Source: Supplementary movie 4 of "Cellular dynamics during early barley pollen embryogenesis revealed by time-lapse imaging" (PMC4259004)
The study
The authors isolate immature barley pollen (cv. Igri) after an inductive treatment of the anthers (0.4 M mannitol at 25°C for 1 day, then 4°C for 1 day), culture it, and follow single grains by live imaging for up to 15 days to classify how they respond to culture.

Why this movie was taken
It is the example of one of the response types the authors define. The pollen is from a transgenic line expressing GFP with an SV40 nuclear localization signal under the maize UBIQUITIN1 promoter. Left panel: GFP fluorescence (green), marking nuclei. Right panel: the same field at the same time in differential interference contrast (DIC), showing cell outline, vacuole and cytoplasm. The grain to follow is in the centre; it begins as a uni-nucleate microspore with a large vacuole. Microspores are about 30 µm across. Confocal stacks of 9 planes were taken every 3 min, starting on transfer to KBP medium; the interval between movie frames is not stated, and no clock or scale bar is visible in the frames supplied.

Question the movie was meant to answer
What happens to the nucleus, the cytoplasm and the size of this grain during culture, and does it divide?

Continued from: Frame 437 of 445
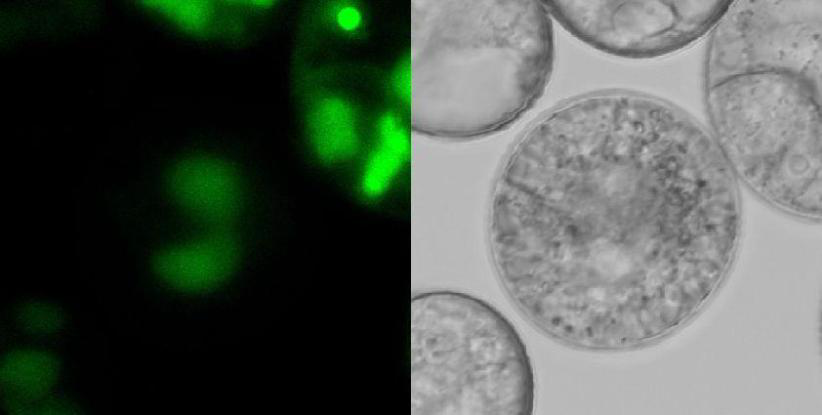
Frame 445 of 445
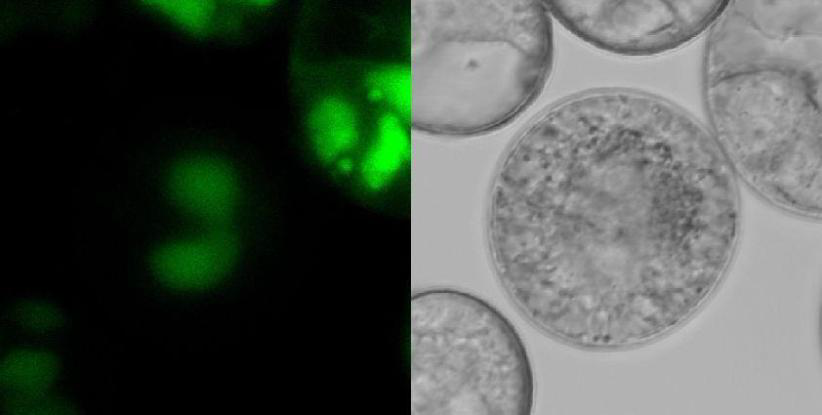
The central grain ends the recording in binucleate interphase. Both nuclei keep discrete NLS-GFP, though their edges touch on one side in projection. Dark granules gather into an arc around one side of the upper nucleus, so the polarity persists. The oblique line from the outer wall breaks up among granules and strands, favouring a cytoplasmic strand over a growing wall. Overall, two nuclear lobes in this grain merge into one round nucleus, which divides once, near-symmetrically; the daughters then enlarge and accumulate reporter. Granular cytoplasm replaces the large vacuole, and the grain ends at least 5% wider than it began; cytokinesis remains unproven. It therefore takes early steps seen in embryogenic pollen, but the authors class this response as non-embryogenic, and no further division follows in the recording.

In the right-hand neighbour's upper cell, the bright GFP sphere moves steadily toward the nucleus beside the partition and becomes indistinguishable from nearby bodies. Cytoplasmic transport probably carries it, but fusion is unproven. The GFP mass there widens, consistent with reimport or with more of a nucleus entering view. Small bodies around the lower cell's bright nucleus keep shifting, as micronuclei or aggregates would.

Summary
A stressed barley microspore can replace its large vacuole with cytoplasm and divide its nucleus symmetrically without going on to form an embryo; the authors list this movie as a non-embryogenic response (Type III). NLS-GFP reports nuclear-envelope state, dispersing at mitosis and returning when envelopes re-form. No clock is shown; at one frame per 3 min, if that applies, the movie would span about 22 h.

At frame 1 the central grain is vacuolate, with its nucleus in a peripheral pocket. By frame 11 two lobes are visible, each with a nucleolus-like spot. They turn and travel around the cell while the outer wall stays still, so the movement is internal. Between frames 100 and 114 the lobes become one round, central nucleus. GFP disperses at frames 126–127 and reappears in two similar nuclei at frames 133–134, about 20 min later at 3 min per frame. Both persist to frame 445 without another division. From about frame 290 to 380 they enlarge and their GFP more than doubles. Granular cytoplasm replaces the clear compartments, and dark granules crowd one flank of the upper nucleus. Neighbours divide further, some abnormally.

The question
The movie answers most of this. The nucleus moves inward and divides once, near-symmetrically (frames 99 to 155); whether it began as two nuclei or one lobed nucleus is uncertain. The cytoplasm clearly increases as the large vacuole is subdivided and lost from view (frames 1, 99, 223, 445). The grain does not widen at first and is, if anything, slightly narrower at frame 203. It then widens by roughly 8–11% to frame 445, ending about 6–10% wider than at the start. The lower-left grain does not widen, so magnification is an unlikely cause, but focus or wall change could contribute. Cell division is unproven: no smooth, continuous wall appears like those in the right-hand neighbour or in the authors' embryogenic Type I movie, and at frame 445 the nuclei seem to touch on one side. Death, exine rupture and a multicellular embryo are not seen.

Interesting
1. Two nuclear lobes become one round nucleus of about twice a lobe's volume, and one mitosis then yields only two nuclei. Fusion of two nuclei, doubling the genome, is moderately likely: the authors' genome-doubling movie opens with the same sequence. One lobed nucleus rounding up is the main alternative. Three-dimensional imaging with a histone marker, plus DNA measurement, would distinguish these.

2. Dark granules gather beside the upper nucleus and stay denser on that flank to the end. The clustering is clear, but their identity is not. Amyloplasts could mean a return toward pollen-like starch storage, which might fit a non-embryogenic fate, whereas other plastids or lipid bodies could reflect embryogenic polarity. Iodine, plastid and lipid markers would identify them; actin or microtubule inhibitors would test transport.

3. The right-hand neighbour forms a smooth partition between re-forming nuclei at about frames 220–226, yet small GFP bodies appear beside them, and it continues development. Poor chromosome segregation, perhaps caused by stress treatment, is moderately likely; reporter aggregates are possible. Histone and tubulin markers with DNA staining would test for micronuclei, and following such grains longer would show whether they survive.

